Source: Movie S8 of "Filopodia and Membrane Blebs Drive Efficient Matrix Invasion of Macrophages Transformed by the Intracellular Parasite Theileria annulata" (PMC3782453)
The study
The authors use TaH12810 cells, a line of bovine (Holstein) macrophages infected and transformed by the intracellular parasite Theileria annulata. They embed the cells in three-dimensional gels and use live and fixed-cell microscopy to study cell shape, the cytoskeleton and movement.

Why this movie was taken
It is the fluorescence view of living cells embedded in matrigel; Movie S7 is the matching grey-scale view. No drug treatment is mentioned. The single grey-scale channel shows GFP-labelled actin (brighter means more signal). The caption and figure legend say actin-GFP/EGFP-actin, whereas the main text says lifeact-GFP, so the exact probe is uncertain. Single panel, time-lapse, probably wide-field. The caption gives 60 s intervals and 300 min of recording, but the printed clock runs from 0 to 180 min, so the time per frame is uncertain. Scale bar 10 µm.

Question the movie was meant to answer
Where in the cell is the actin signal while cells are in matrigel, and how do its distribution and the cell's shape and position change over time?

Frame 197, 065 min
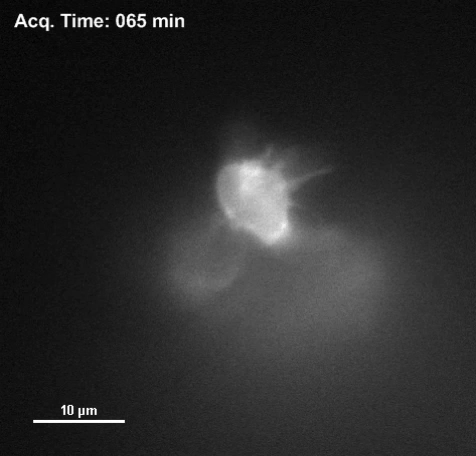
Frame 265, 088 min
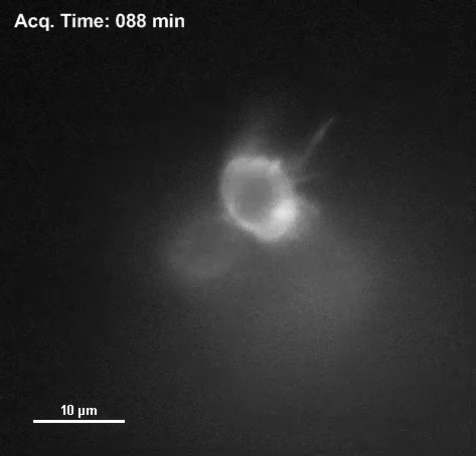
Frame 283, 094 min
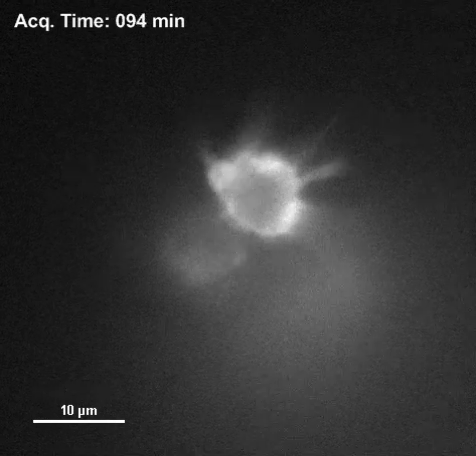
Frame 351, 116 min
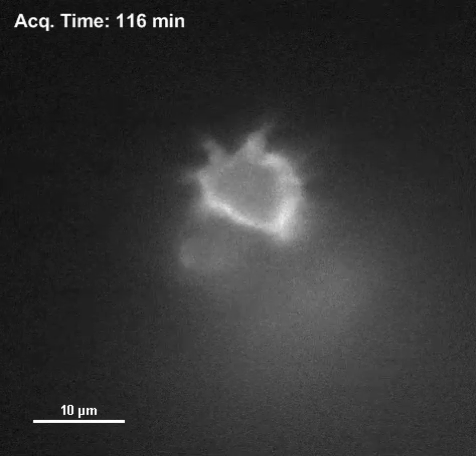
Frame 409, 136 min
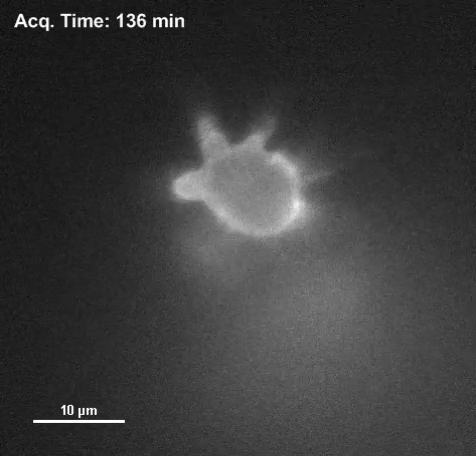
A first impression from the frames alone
A flank spike keeps reappearing at nearly the same spot in the gel for over an hour. Frames: a thin process projects from the same flank and ends at a similar place at 65, 66, 72, 77, 94, 97, 118, 128, 133, 136 and 144 min, despite large changes in shape and intermittent loss nearby. This is more persistence than the notes' picture of spikes that simply turn over. Inference: it may be one long-lived anchor seen in and out of focus, or repeated outgrowth along a cleared track or matrix fibre.

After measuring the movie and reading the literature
A gel spike keeps its line while pulsing
In one infected macrophage moving through gel, a thin spike on the cell's side kept roughly the same place and direction for about an hour and a half while its length changed from minute to minute; no complete loss and regrowth was shown.

Tests that would decide the cause could not be run on these movies: there is no gel, degradation or adhesion label, no 3D view and no cutting, and the cell's flank barely moves, so a line held by the gel cannot be told from a fixed site on the cell. Regrowth through a reused hole, the more interesting reading, was not shown.

What is seen, in one cell, is a flank spike that keeps broadly one place and direction. From frame 180 to 460 it is detected in 78 of 94 one-minute samples, or 83 or 93 with other criteria. Early its angle is tight, SD about 1.5 degrees to frame 269; later the spread often approaches what the 20-degree window would allow by chance. Shuffled placement is rejected over the whole period, but late peak occupancy is only marginal (p 0.078), and the null is too generous because it counts pieces of one interrupted spike as separate.

Two parts of the first reader's account fail. The tip does not end at one place: its distance changes by about 1.5 µm in a typical minute. And the spike is not alone: five other sectors are occupied in 44-67 of 94 minutes, and time averages show separate spokes.

Most gaps look like focus or weak signal. At 10 of 11 below-threshold minutes I could view the matching DIC image: a process was visible by eye near the flank in 8 and unclear in 2; none showed clear full loss. Blunt forms at frames 201, 285 and 327 alternate with thin ones. One other cell, Movie S14, shows three swellings on one line with a thread between, read by eye. Three further cells were seen only as sampled stills and are untested. One neighbouring DIC line has a separated piece later rejoined, which may simply be a process crossing focus. No gel feature is visible on the flank line beforehand.

I therefore favour one long-lived, pulsing process, with replacement by close neighbours not excluded. The source paper reports blebs growing and decaying along existing filopodia and measures one such event; Figs 2 and 5 were viewed. It does not, in what I read, report hour-long direction or repeated cycles. Hours-long oscillating protrusions that widen gel openings are known in cancer cells. What remains new is one example in this macrophage line. A useful next step is fast 3D imaging with labelled gel to see whether a hole outlasts the process.

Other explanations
(1) True retraction and regrowth along a cleared or plastically opened track, about 15%. For: one neighbouring DIC line shows a separated piece at frames 351-357 with a process on that line at 360 (1 event), possibly one process crossing focus. Against: 0 of 10 viewed gaps shows full loss on the flank. (2) Turnover of several neighbouring spikes at a preferred cortical site, about 10%: fits the broad late angles and multiple DIC threads; not excluded. (3) Pre-existing fibre or gel flaw, about 3%: no DIC feature on the line before the spike, but DIC might miss one. (4) Load-bearing tip anchor, about 2%: untested; changing tip position argues against a fixed tip. Artefacts: frame repetition handled by using one image per minute; sampled maxima reach 249 with no evidence that the faint spike is clipped; focus is a real contributor. DIC shows a ray in the same sector, so it is not a camera artefact.

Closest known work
PMC6175826 (opened, passages), nearest: breast cancer cells in plastic nanoporous gels extend oscillatory actin-rich protrusions with lifetimes of hours, whose extension-retraction cycles widen openings before migration. Same: long-lived, oscillating actin protrusions in a gel before passage. Different: cell type, gel, invadopodia markers and matrix displacement measured there and absent here. Left as new: only an example in a rounded parasite-transformed macrophage, with per-minute direction and length, in 1 cell plus 1 by eye. PMC3782453 (source, opened): one bleb cycle along an existing filopodium. PMC8786978 (opened, passages): computational protrusion-retraction cycles in fibre networks. PMC5651867 (abstract only): multi-cycle filopodial elongation with a change in direction.

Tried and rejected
My first version said spikes 'keep regrowing' and listed frame 348 as a gap; neither stands: 348 is not below threshold, and full loss was seen in 0 of 10 viewed gaps. Body segmentation for motion correction was dropped because area and centroid jump as brightness changes. Vertical-line kymographs agree but mix neighbouring rays. Tip tracing hits its 129 px limit for the upper-left and left rays, so those tips were not used. S14 temporal SD maps did not settle it; its kymograph was only read by eye.

